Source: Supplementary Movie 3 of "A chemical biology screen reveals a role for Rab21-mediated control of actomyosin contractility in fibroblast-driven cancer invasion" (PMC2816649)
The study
The authors culture human carcinoma-associated fibroblasts (CAFs) with collagen I/Matrigel matrices, use drugs and siRNA to interfere with the fibroblasts, and test how well they remodel the matrix and whether squamous carcinoma cells then invade it. Part of the work asks what Rab family small G proteins, which control vesicle traffic, do in the fibroblasts.

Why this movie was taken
To follow Rab21 in a live CAF plated on a deformable collagen I/Matrigel mixture. No drug or siRNA treatment is mentioned for this cell. Red is MARS-lifeact, which marks F-actin; green is CFP-Rab21, a fluorescently tagged Rab21. It is a single-panel, two-colour confocal time-lapse showing part of one cell, 40 frames. Scale bar 10 µm. The frame interval is not given and no clock is printed. The movie has no descriptive caption; the markers are taken from the methods and the matching figure.

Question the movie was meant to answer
Where is Rab21 in the cell over time, and does its distribution bear any relation to movements of the cell edge?

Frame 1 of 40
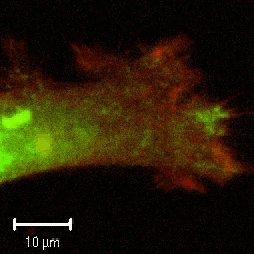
A carcinoma-associated fibroblast reshapes its matrix by extending actin-driven protrusions, gripping collagen through integrins and pulling with actomyosin. Those integrins must be taken in and returned to the surface, and in other cells Rab21, a small GTPase of early endosomes, binds integrin α subunits and supports this traffic. The movie asks whether tagged Rab21 bears any relation to where the edge of this untreated cell advances or withdraws on a deformable matrix.

At the start, the cell has one broad arm ending in a ragged front. Lifeact marks F-actin concentrated in separate ruffles or small lamellipodia and in thin, filopodium-like spikes, so the front is probably several semi-independent protrusions. The lower flank behind it is smooth and concave, as expected of an edge under tension between adhesions, though tension is not measured here.

CFP-Rab21 is strongest toward the cell body, in bright, probably endosomal or perinuclear compartments plus a diffuse pool that may be partly overexpressed cytosolic protein. A separate branched patch, roughly 7 µm long, lies at the front just behind the spikes, while neighbouring actin-rich lobes have little. It could be clustered vesicles, tubular endosomes or Rab21 near adhesions. One frame cannot say whether this part of the edge is extending, holding or retracting.

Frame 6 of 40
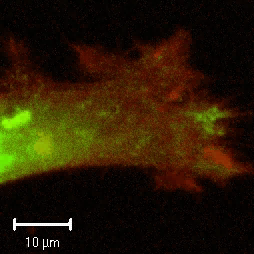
The fibroblast is remodelling actin at its front without moving the arm as a whole, and its protrusions act independently. The upper lobe pushes its tip out by about 1 µm into a sharper point, probably by actin polymerisation against the membrane. The lower flank lobe loses its concentrated F-actin spot and its tip draws back slightly. At the lower front corner, the narrow actin band becomes a broader bar extending further inward, which could be a ruffle folding back or actin gathering into a contractile bundle.

The Rab21 patch barely changes: it keeps its place and branched outline behind the spikes, while fainter puncta in the arm rearrange between frames. That persistence argues against a chance cluster of freely moving vesicles and favours an anchored structure, perhaps endosomes held near adhesions or Rab21 at the adhesions themselves; no adhesion marker tests this. The edge beside the patch largely holds, while the advancing upper tip has little Rab21, so local enrichment is not needed for this small extension.

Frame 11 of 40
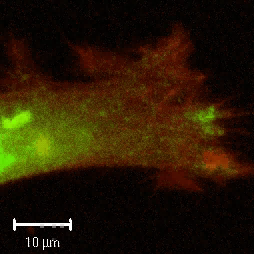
The fibroblast's front is probably starting to withdraw around the Rab21 patch, while its upper lobe keeps advancing. The patch's forward arm, which reached into the base of a spike, shortens gradually by about 1.5 µm, and the dense F-actin beside it recedes by a similar amount, leaving thin F-actin spikes standing bare ahead. Such spikes could be retraction fibres, membrane still tethered to matrix as the edge between them draws back, although filopodia would look similar. The patch's rear and small lower spot stay put, so it is compacting rather than travelling inward. It may be following the membrane or losing Rab21 from its tip; integrin uptake from loosening adhesions would fit, but no integrin marker tests this.

At the lower corner, dense F-actin gathers inward into a compact block, which fits contraction or a folding ruffle. The corner itself is not withdrawing: its thin actin tip continues out toward the limit of the field. The upper tip narrows and gains almost another 1 µm, again without Rab21 enrichment. Any link to Rab21 therefore looks more like local withdrawal than extension, but this is one small event.

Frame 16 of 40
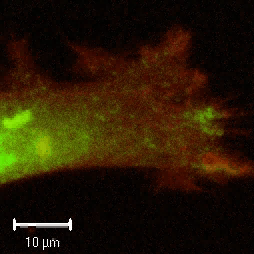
The fibroblast's front pauses around the Rab21 patch while its lower corner pushes out. The patch stays behind the spikes, so the withdrawal suggested earlier does not progress here. Its lower spot becomes joined to the main body by a curved strand, which could be endosomes clustering, tubules linking them, or Rab21 outlining a membrane fold. The spikes ahead stay largely in place, as would be expected if they are still tethered to matrix.

The upper lobe advances briefly, then stops: its pointed tip becomes blunt and ends roughly 0.5 µm back. The small lobe between it and the patch instead broadens gradually and gains F-actin, probably a local ruffle or lamellipodium, without clear Rab21 enrichment.

At the lower corner, the F-actin block thins into a wedge whose outer part lengthens by about 1.5 µm and nears the limit of the field, probably through polymerisation at its tip. A Rab21 streak, faint before, becomes clearer along the flank behind that growing tip. Rab21 can therefore lie beside an extending protrusion, although it does not fill the tip itself.

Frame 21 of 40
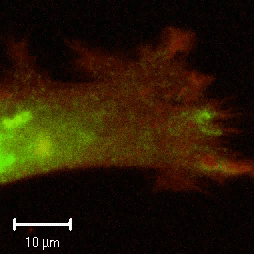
The fibroblast shifts its forward push to the small lobe between the upper lobe and the Rab21 patch, and to its lower corner. The F-actin that gathered in the small lobe now accompanies a tip that sharpens and advances by about 1 µm, as expected if polymerisation is driving the membrane out. CFP-Rab21 is not enriched there, so this is a second small extension without local Rab21. The upper lobe's tip broadens while its sides draw in just behind, leaving an actin-rich head on a narrower neck, probably a ruffle being reshaped.

Withdrawal resumes slowly around the Rab21 patch. Its upper part becomes more compact and its front recedes by about 0.5 µm, together with the actin-rich edge beside it, while the curved lower strand recedes only slightly. An anchored lower compartment and an upper part that follows the edge would produce this.

At the lower corner, the inner F-actin block shrinks while the outer strip strengthens and grows to the limit of the field, so actin is being lost inward and built outward. The Rab21 streak persists behind it and its strongest part shifts slightly outward.

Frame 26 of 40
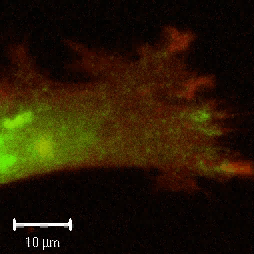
The fibroblast stops pushing out its small lobe and gathers the F-actin there into a narrow curved band. The tip, which was advancing, now nearly holds and turns blunt while the actin around the band fades, leaving a wider cleft toward the Rab21 patch. A lamellipodium folding up into a ruffle would produce this, as would actomyosin drawing filaments into a bundle; without a myosin marker or height information they cannot be separated. Rab21 still does not gather at this lobe.

At the lower corner, the inner F-actin block disappears by stages and the outer strip thickens into a bar that runs out of the field, so actin is probably lost inward and built or bundled outward. CFP-Rab21 persists at the bar's inner end and just behind it, outlasting the actin block that lay beside it.

The main Rab21 patch creeps inward by roughly another 0.5 µm at its front, with a weaker link to its lower strand. Its peak dims no faster than Rab21 elsewhere in the arm, so the dimming is probably bleaching. The upper part keeps receding slowly, while the fainter membrane ahead is nearly stationary.

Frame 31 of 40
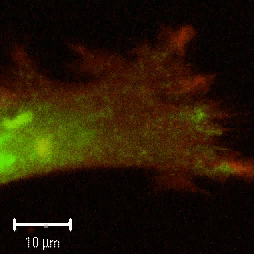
The fibroblast loosens the F-actin band in its small lobe, so the folded or bundled state was short-lived. The band straightens and spreads into a fainter wedge, while a thin point re-forms at the tip with little net advance. A ruffle flattening back out would produce this, as would a relaxing bundle; the quick reversal slightly favours a ruffle. In the upper lobe, actin fades from one side of the head and leaves a narrow, slanted bar, probably uneven turnover. Neither lobe gains clear Rab21.

The main Rab21 patch narrows as the upper part loses its outermost 0.5 µm or so, and the actin-rich edge beside it recedes by about the same amount. The lower strand still reaches the spike bases. The upper compartment therefore keeps moving back with its edge while the strand stays anchored.

At the lower corner, CFP-Rab21 condenses into a brighter spot at the actin bar's inner end, and the bar withdraws from that spot. The spot brightens while Rab21 in the rest of the arm slowly fades, so the protein is concentrating there and is not merely being uncovered. Endosomes clustering near a changing adhesion would fit.

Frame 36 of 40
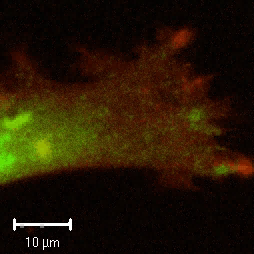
The fibroblast now pulls in several protrusions and starts a new one next to the main Rab21 patch. The lower flank lobe withdraws its thin tip by nearly 2 µm, mostly late in the interval, and a pointed protrusion on the opposite flank also shortens. Neither has clear Rab21, so withdrawal, like extension, can proceed without local enrichment.

The main Rab21 patch rounds up as its front recedes by about 0.3 µm, with the dense actin edge drawing back similarly, and its lower strand fades by roughly a quarter. Endosomes clustering inward, or Rab21 leaving the membrane, would both fit. Between the patch and the small lobe, a thin F-actin sheet spreads forward from about frame 35, probably a new lamella pushed out by polymerisation. It holds no detectable Rab21, so edge beside the patch can advance while the patch itself moves back.

At the lower corner, F-actin gathers into a rounded outer head while Rab21 condenses further into a spot at its inner end. The two now separate more clearly, which supports a distinct Rab21 compartment. The small lobe's actin wedge breaks down further, and its front settles back slightly.

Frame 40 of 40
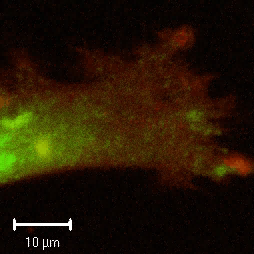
The fibroblast keeps spreading the thin lamella between the small lobe and the main Rab21 patch: it enlarges by almost half again, from about 5 to 7 µm², still without Rab21. Edge advance here is therefore again strongest where Rab21 is lacking.

At the lower corner, actin shifts from a rounded outer head with a thin inner bridge into a broader, slanted wedge, and its densest part moves slightly inward, as would follow from a ruffle folding or a protrusion beginning to contract; its far edge lies outside the field. CFP-Rab21 remains a compact, still brightening spot at its inner side with little actin overlap, further supporting a separate compartment, probably clustered endosomes.

In the small lobe, F-actin disperses while the fine tip holds; in the upper lobe, the slanted bar gives way to a rounder, dimmer head. Neither gathers Rab21. The main patch recedes only slightly, and its lower strand, still dim, reaches the spike bases.

Over the movie, the upper patch has moved back with the actin-rich edge around it, while the main extending lobes lacked Rab21. The corner is an exception, and Rab21-free protrusions also withdrew, so the link is partial. A role in integrin uptake or recycling remains possible but untested here.

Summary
A carcinoma-associated fibroblast remodels matrix by pushing out actin-rich protrusions, holding collagen through integrins and pulling with actomyosin. In other cells, Rab21 binds integrin α tails and carries β1 integrins into early endosomes (PMC4342575). The frame interval is unknown, so times are frame numbers. Through all 40 frames, the arm stays in place and its smooth concave flank holds, while the front protrusions act independently. The upper lobe extends by about 2 µm in frames 1–13, then blunts into a rounded head. The small lobe advances about 2 µm by frame 21, then stalls. The lower corner gathers F-actin inward by frame 11, then grows outward at least 2 µm and leaves the field by about frame 21. The lower flank lobe withdraws its tip in frames 31–36. A thin lamella spreads between the small lobe and the Rab21 patch in frames 35–40.

CFP-Rab21 stays strongest toward the cell body, with a second patch behind the front spikes. The front of that patch's upper part recedes steadily by almost 4 µm, and its centre by nearly 3 µm. Its lower strand moves less than 1 µm. The patch's peak dims no faster than the arm, so that dimming is mostly bleaching, but its shrinkage is real.

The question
Partly answered. CFP-Rab21 lies mainly toward the cell body, in a lasting patch behind the spikes (frames 1–40), and in a streak at the lower corner that condenses into a spot (clearest in frames 31–40). The best link is to slow withdrawal: the upper patch moves back together with the actin-rich edge beside it, which recedes by about 1–2 µm or more depending on where the edge is drawn (1, 11, 21, 31, 40), leaving spikes that may be retraction fibres. Rab21 is not enriched in the upper lobe (1–13), the small lobe (11–21) or the new lamella (35–40) as they advance. The match is in the overall trend, not step by step. Two things limit it: the lower corner extends with Rab21 just behind its tip (11–31), and the lower flank withdraws without clear Rab21 (31–36). One cell gives an association at most, not a cause. In the companion movies, control fibroblasts spread long arms while those given Rab21 siRNA stay rounded, which suggests Rab21 is needed for spreading or adhesion but not how.

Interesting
First, at the lower corner, Rab21 runs along the flank from frame 1, shifts outward by 2 µm or so as the actin bar grows, and condenses into a spot at the bar's inner end, brightening while the arm fades (16, 21, 31, 40). Endosomes may be gathering near a new or changing adhesion. I am fairly sure of the sequence and unsure of the cause. Imaging Rab21, actin, paxillin and integrin α5 together, with a wider field and a membrane marker, would test it.

Second, the patch has a receding upper part and a more fixed lower strand, suggesting two compartments, perhaps endosomes following the edge and adhesion-associated membrane. My confidence is moderate. Photobleaching recovery and TIRF or electron microscopy could separate them.

Third, a round body about 2–3 µm wide near the cell body keeps both signals from frame 1 to 40 and loses only about a tenth of its Rab21-channel signal, while the arm loses about a third. This favours autofluorescent material, perhaps a lysosome, over an actin-coated vacuole, but does not prove it. Untransfected controls, LAMP1 and dextran uptake would help.

